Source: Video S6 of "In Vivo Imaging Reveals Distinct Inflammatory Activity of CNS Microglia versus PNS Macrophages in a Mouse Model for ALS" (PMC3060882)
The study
The authors use time-lapse two-photon microscopy in living, anaesthetised, ventilated mice carrying the ALS-linked SOD1-G93A transgene. They follow microglia in the spinal cord, macrophages in peripheral nervous tissue, and nearby axons at several ages, with and without laser cuts of single axons.

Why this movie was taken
It records microglia in the lateral column of the exposed lumbar spinal cord of a 120-day-old SOD1-G93A mouse (advanced clinical stage). The caption mentions no laser lesion. Microglia express EGFP from the Cx3cr1 locus (green to yellow-green here; monocytes and macrophages carry it too). Projection neurons and their axons express EYFP under THY1, shown in red. Single panel; each frame is a maximum intensity projection of a z-stack, 128 s apart, over 60 min (clock printed). Rostral is to the left. White arrows were added by the authors. Scale bar 20 µm.

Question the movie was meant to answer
What do microglia at this disease stage look like, and what, if anything, do their cell bodies and processes do over an hour?

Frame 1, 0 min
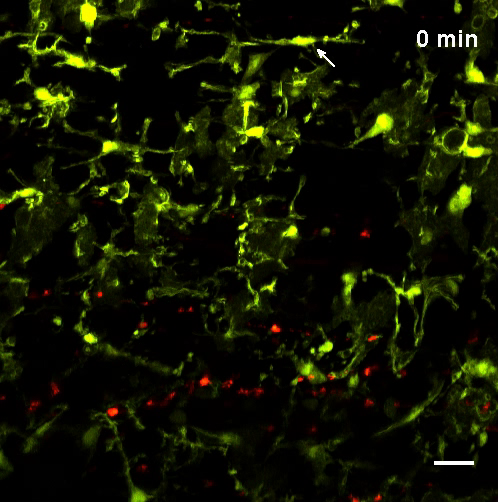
Microglia, the resident immune cells of the spinal cord, share the lateral column with long axons running rostrocaudally. In healthy cord, small-bodied microglia hold fairly separate territories and keep extending and retracting fine branches, sampling the tissue while their cell bodies stay put. Injury, often through released ATP, draws those branches toward damage. Here no laser cut is mentioned, so the film tests what these cells do amid the chronic degeneration of late SOD1-G93A disease.

At this stage the EGFP-positive cells are crowded and far from the evenly branched surveying form. Some carry a few thick, blunt processes; others are stretched along the axon axis, like the arrowed cell, probably constrained by the fibre tracts. Broad, dim, sheet-like profiles lie among them, and several cells enclose round dark spaces, one about 12 µm across. Those could be phagocytic cups or vacuoles, or membrane wrapped around swollen axons or myelin debris.

Axonal EYFP survives mostly as beads and short fragments, partly lined up in rows, which suggests axons breaking down, although fibres leaving the imaged volume could also look interrupted. EGFP cannot separate microglia from any infiltrating monocytes, and whether these cells still survey, or migrate, needs the later frames.

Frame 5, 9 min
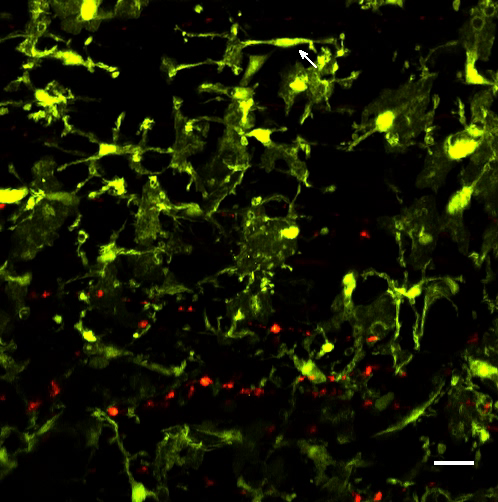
The microglia are highly motile: some move whole cell bodies, while many others reshape from a nearly fixed position. The arrowed cell's soma shifts about 8 µm rostrally along the axon axis in 9 min, roughly 1 µm/min, and its caudal process shortens. Axonal EYFP beads stay put, so tissue drift does not explain this. Healthy surveying microglia usually keep their somata in place, so this cell looks migratory, probably pulling itself along the fibre tract.

The dim sheets now read as living lamellae, not inert debris. In the crowded central group they spread and change outline between frames, and small rings form and vanish at their margins, consistent with actin-driven ruffling and possibly macropinocytosis. The 12 µm ring is replaced by a bright cell body over about 4–7 min. The neighbouring soma may have moved into the space, or over it in projection, or the cup may have collapsed; engulfment is unproven, as no EYFP cargo is visible inside.

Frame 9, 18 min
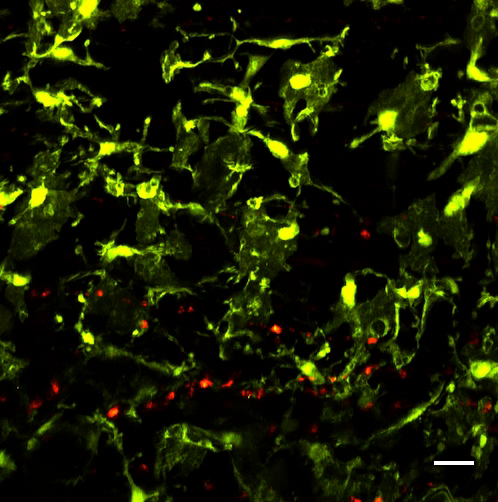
Soma migration turns out to be shared by several cells, and it is episodic and not aligned across the group. The arrowed cell advances a few micrometres more rostrally and then stalls from 13 min, while a microglial soma below it travels about 10 µm obliquely caudally, mostly before 16 min. That cell keeps a stretched trailing process and sends a thin one ahead, ending close to an EYFP bead, though contact cannot be judged in projection. Another soma farther rostral elongates and glides about 7 µm caudally. Since neighbours take different headings while the axonal beads stay fixed, one common attractant source seems unlikely; scattered local cues or undirected motility fit better.

The rings fall into two kinds. Some cups last only a few minutes, rounding up and dissolving into ruffles, as abortive macropinocytosis would produce. Others persist, including one of about 8 µm that formed at a lamellar edge beside an EYFP bead by 11 min. Most look empty, but at the caudal edge of the field one EGFP-lined compartment has framed an irregular clump of EYFP since the start. It narrows from about 10 µm to about 7 µm across by 18 min with the EYFP still in it, so it is the best candidate here for a phagosome holding axonal material, although projection could also stack membrane over debris.

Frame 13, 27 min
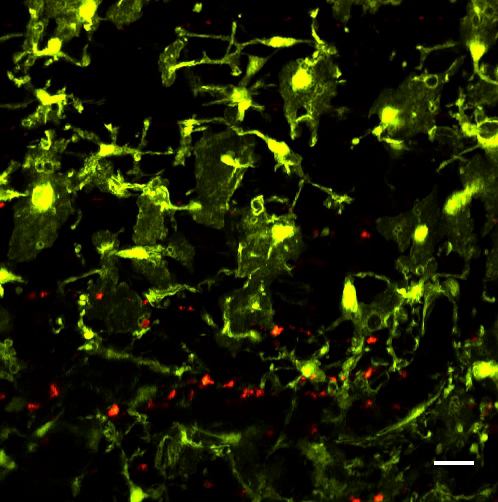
Microglia are doing two things at once: a few cells translocate, while many more ruffle and form cups that can become closed-looking rings, consistent with macropinocytosis or phagocytosis, though no fluid tracer reports uptake. In a sheet-like cell close to the arrowed one, a folded cup at the lamellar edge breaks up by 22 min, and a ring only about 4 µm across stands near its place at 24 min and lies closer to the soma by 27 min, as a newly closed macropinosome would. The 8 µm ring beside an EYFP bead, in a flat cell of the caudal half, behaves differently: its rim looks frayed at 20 min but is smooth again at 22 min, and it keeps its size to 27 min. In other macrophages, macropinosomes can be up to 10 µm wide (PMC9630563), so both sizes are possible.

Migration has switched cells. The arrowed soma and its oblique neighbour now pause, while a caudal soma moves about 9 µm caudally, its trailing process thinning, and presses against a persistent round compartment. The neighbour's leading process withdraws from the EYFP bead by 20 min, then grows a bushy tip well short of it, which looks like probing rather than homing.

EGFP membrane now seems to surround a second bead, but projection cannot prove engulfment.

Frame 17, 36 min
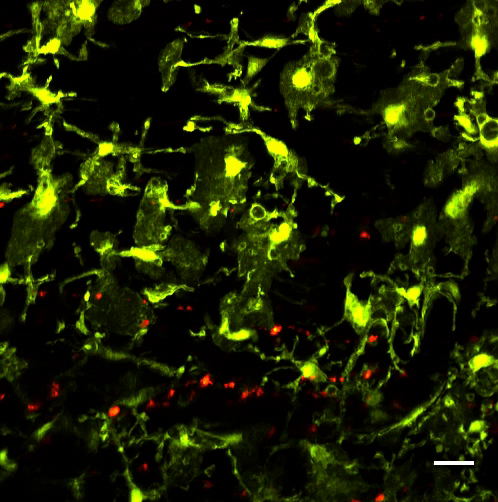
The microglia are still ruffling, and one cup can be followed as it seems to seal. In the central flat cell, a folded cup tightens into a thick-walled ring by 29 min, then becomes a smooth, thin-walled sphere about 8 µm across by 36 min. That looks like a macropinosome or phagosome rounding up after closure, with the enlargement of its cavity probably due to fusion or fluid entry. It holds no visible EYFP.

The process of the obliquely oriented migrating cell drops its bushy tip and sends a side branch roughly 15 µm toward a small EGFP-positive fragment by 31 min, then withdraws most of it by 36 min. So fast, reversible probing survives alongside amoeboid movement.

Translocation passes again between cells: the arrowed soma resumes a slow rostral glide of about 5 µm, while a compact spindle soma in the caudal half broadens and flows about 8 µm obliquely after 29 min, toward an EYFP bead. As it arrives, a loop of membrane about 11 µm across sweeps over the bead at about 32 min, then opens by 36 min into an arch standing over it. The bead neither moves nor dims, so this looks like a failed or incomplete attempt at wrapping, although the encounter may be accidental and depth is projected. The other axonal beads also remain, with no visible clearance.

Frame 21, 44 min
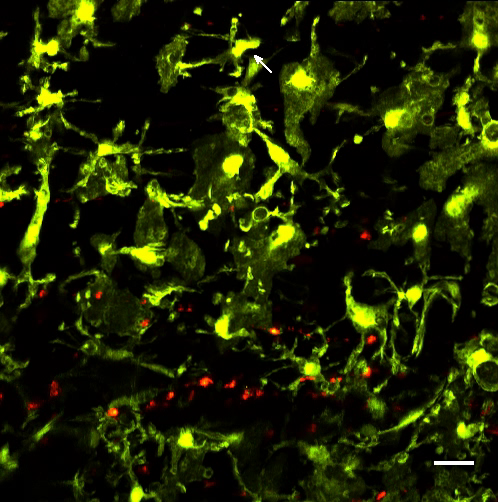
The microglia can switch quickly between a spread, ruffling form and a migrating one. The rostral-most large flat cell does this most clearly: its soma moves into its own broad lamella, which narrows and is largely gone by 44 min, leaving a spindle. The soma advances about 18 µm (roughly 2 µm/min), mostly after 38 min, suggesting that the lamella acts as a leading edge and actomyosin contraction then gathers the cell body in. The path runs mostly across the axon axis, so my earlier idea that fibre tracts steer these cells is weakened.

The arrowed soma also speeds up after 38 min, gliding about 13 µm rostrally to its process branch point while its caudal process retracts. Caudal to it, a flat cell holds its soma still but extends a lamellar tongue.

Vacuole fates diverge. The 8 µm sphere persists, a smaller ring in the same cell is lost after 42 min, and a 12 µm dark-centred cavity becomes distinct at the caudal edge. None shows EYFP inside, and the axonal beads stay put.

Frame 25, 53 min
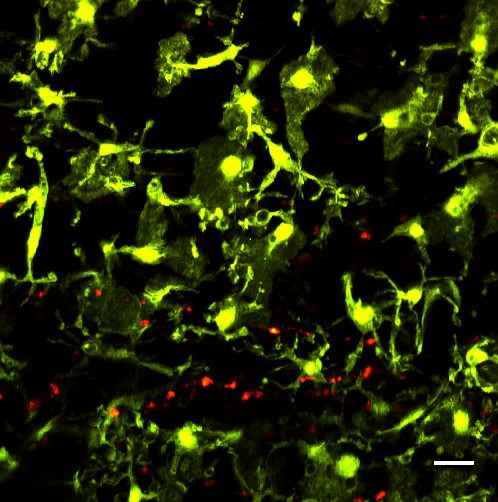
The arrowed microglia now pours its cell body into its own leading process. The soma glides roughly 12 µm further rostrally, fastest after 51 min, and becomes a long spindle; side branches shorten behind it, while the lamella ahead barely advances. That fits an anchored front with rear contraction squeezing the soma forward, probably by actomyosin.

The rostral-most spindle cell shows the next step, tail release: its soma has nearly stopped, while its trailing end separates from the neighbouring cells after 49 min and draws in. A broad tongue on a caudal cell collapses into a tapered process between 49 and 53 min, without comparable soma movement, so retraction need not lead to migration.

A new soma appears within a dim flat cell caudally after 47 min, too quickly for new EGFP synthesis; it probably moved up from deeper tissue.

Beside the central stationary soma, a small cup appears at 49 min and is gone by 53, while the 8 µm sphere persists. The EYFP beads remain uncleared.

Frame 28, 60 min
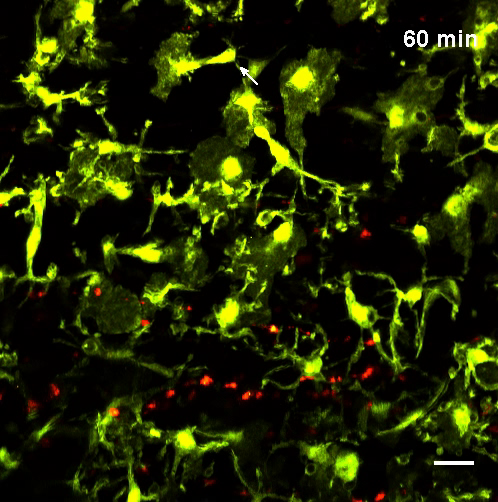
The arrowed microglia continues its stepwise migration but does not complete the step. Part of the soma's contents has passed forward to the base of the lamella, while a bright portion remains at the rear, so the body is drawn out into two masses joined by a waist. The rear edge draws in by about 3 µm, leaving only the thin tail the arrow marks. Ahead, the lamella spreads by roughly a tenth and its front advances about 2 µm, mostly by 56 min, so the front has resumed modest growth after holding still while the rear contracted.

The obliquely oriented cell loses its side branch by 60 min as a bulb swells in its former trailing process, suggesting cytoplasm is flowing rostrally. This may be the start of a polarity reversal, though the soma has barely moved. Rostral to the central stationary soma, a broad lamella thins to a strand, while nearby membrane at that soma's margin spreads into a ruffled sheet, so protrusions are remodelled locally.

The sphere in the central flat cell shrinks and distorts into an open-looking loop, a reminder that roundness in projection does not prove closure.

The EYFP beads stay put: over the hour, vigorous microglial motility produced no visible axonal clearance.

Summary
Microglia normally survey from fixed cell bodies. In this late-stage SOD1-G93A cord, EGFP-positive cells instead combine spread, ruffling sheets with stretched, migrating forms. The arrowed soma moved up to 8 µm rostrally by 9 min, stalled from 13 min, resumed slowly after 27 min, then stretched into its leading process; by 60 min even its rear portion had advanced about 40 µm, leaving a thin tail. A rostral flat cell turned into a spindle between 36 and 44 min, moving about 18 µm across the axon axis. Others shifted briefly or reshaped in place, so migration was episodic and uncoordinated. This stepwise pattern suggests protrusion, anchorage and rear contraction, probably by actomyosin. Fine processes still probed and withdrew (27–36 min). Ruffled cups opened and dissolved, or tightened into rings; one was a smooth 8 µm sphere by 36 min, resembling a macropinosome or phagosome, but became an open-looking loop by 60 min. Most rings looked empty, yet one caudal compartment framed EYFP from the start, and one cell swept a membrane loop over an EYFP bead at 32 min without removing it. EYFP axon beads stayed largely in place, without visible clearance.

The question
The movie clearly answers what these cells look like and do, but only partly what that means. They are crowded, with thick processes or broad lamellae, and few resemble evenly branched surveying microglia (0 min). Processes and sheets remodel within minutes, and some somata translocate: compare the arrowed cell at 0, 18, 44 and 60 min and the rostral flat cell at 36 and 44 min. Other somata barely move. Neither engulfment of axons nor attraction to them is demonstrated, although the EYFP-filled compartment suggests some earlier uptake. In the study's control movie of the lateral column, most somata stay nearly fixed for 45 min before any lesion, so surgery and imaging alone are an unlikely cause, but that is one animal. EGFP signal spread from about 20% to 33% of the field over the hour while EYFP changed far less; whether cells spread, gathered or were detected better is unknown. EGFP cannot exclude monocytes, whose numbers in the lumbar cord of these mice rise with disease (PMC7191738).

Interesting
1. Somata become distinct within sheets that were already spread, as in the central flat cell between 18 and 36 min. Lamellae may lead and cell bodies follow from deeper tissue. Moderately confident, since depth is projected and EGFP brightened overall. Test: analyse the original z-stacks with a nuclear label, and inhibit myosin II.

2. Rings differ in contents. The caudal compartment holds EYFP (clearest at 0–13 min), while large dark cavities, such as the caudal one clear at 44 and 60 min, show none. The first may be a phagosome; the others may be fluid vacuoles, or membrane wrapped around unlabelled myelin or axons. The EYFP overlap is clear; enclosure is not. Test: check single optical planes, add fluid-phase dextran and a myelin dye, then correlative electron microscopy.

3. Neighbours move at different times and in different directions while axon beads remain, even when a membrane loop passes over one (32 min). Cells may follow local cues, or may have lost effective responses to damage. The lack of coordination is fairly clear; its cause is speculative. Test: track cells against randomised bead positions, apply ATP or a laser lesion, and compare ages and wild-type controls.

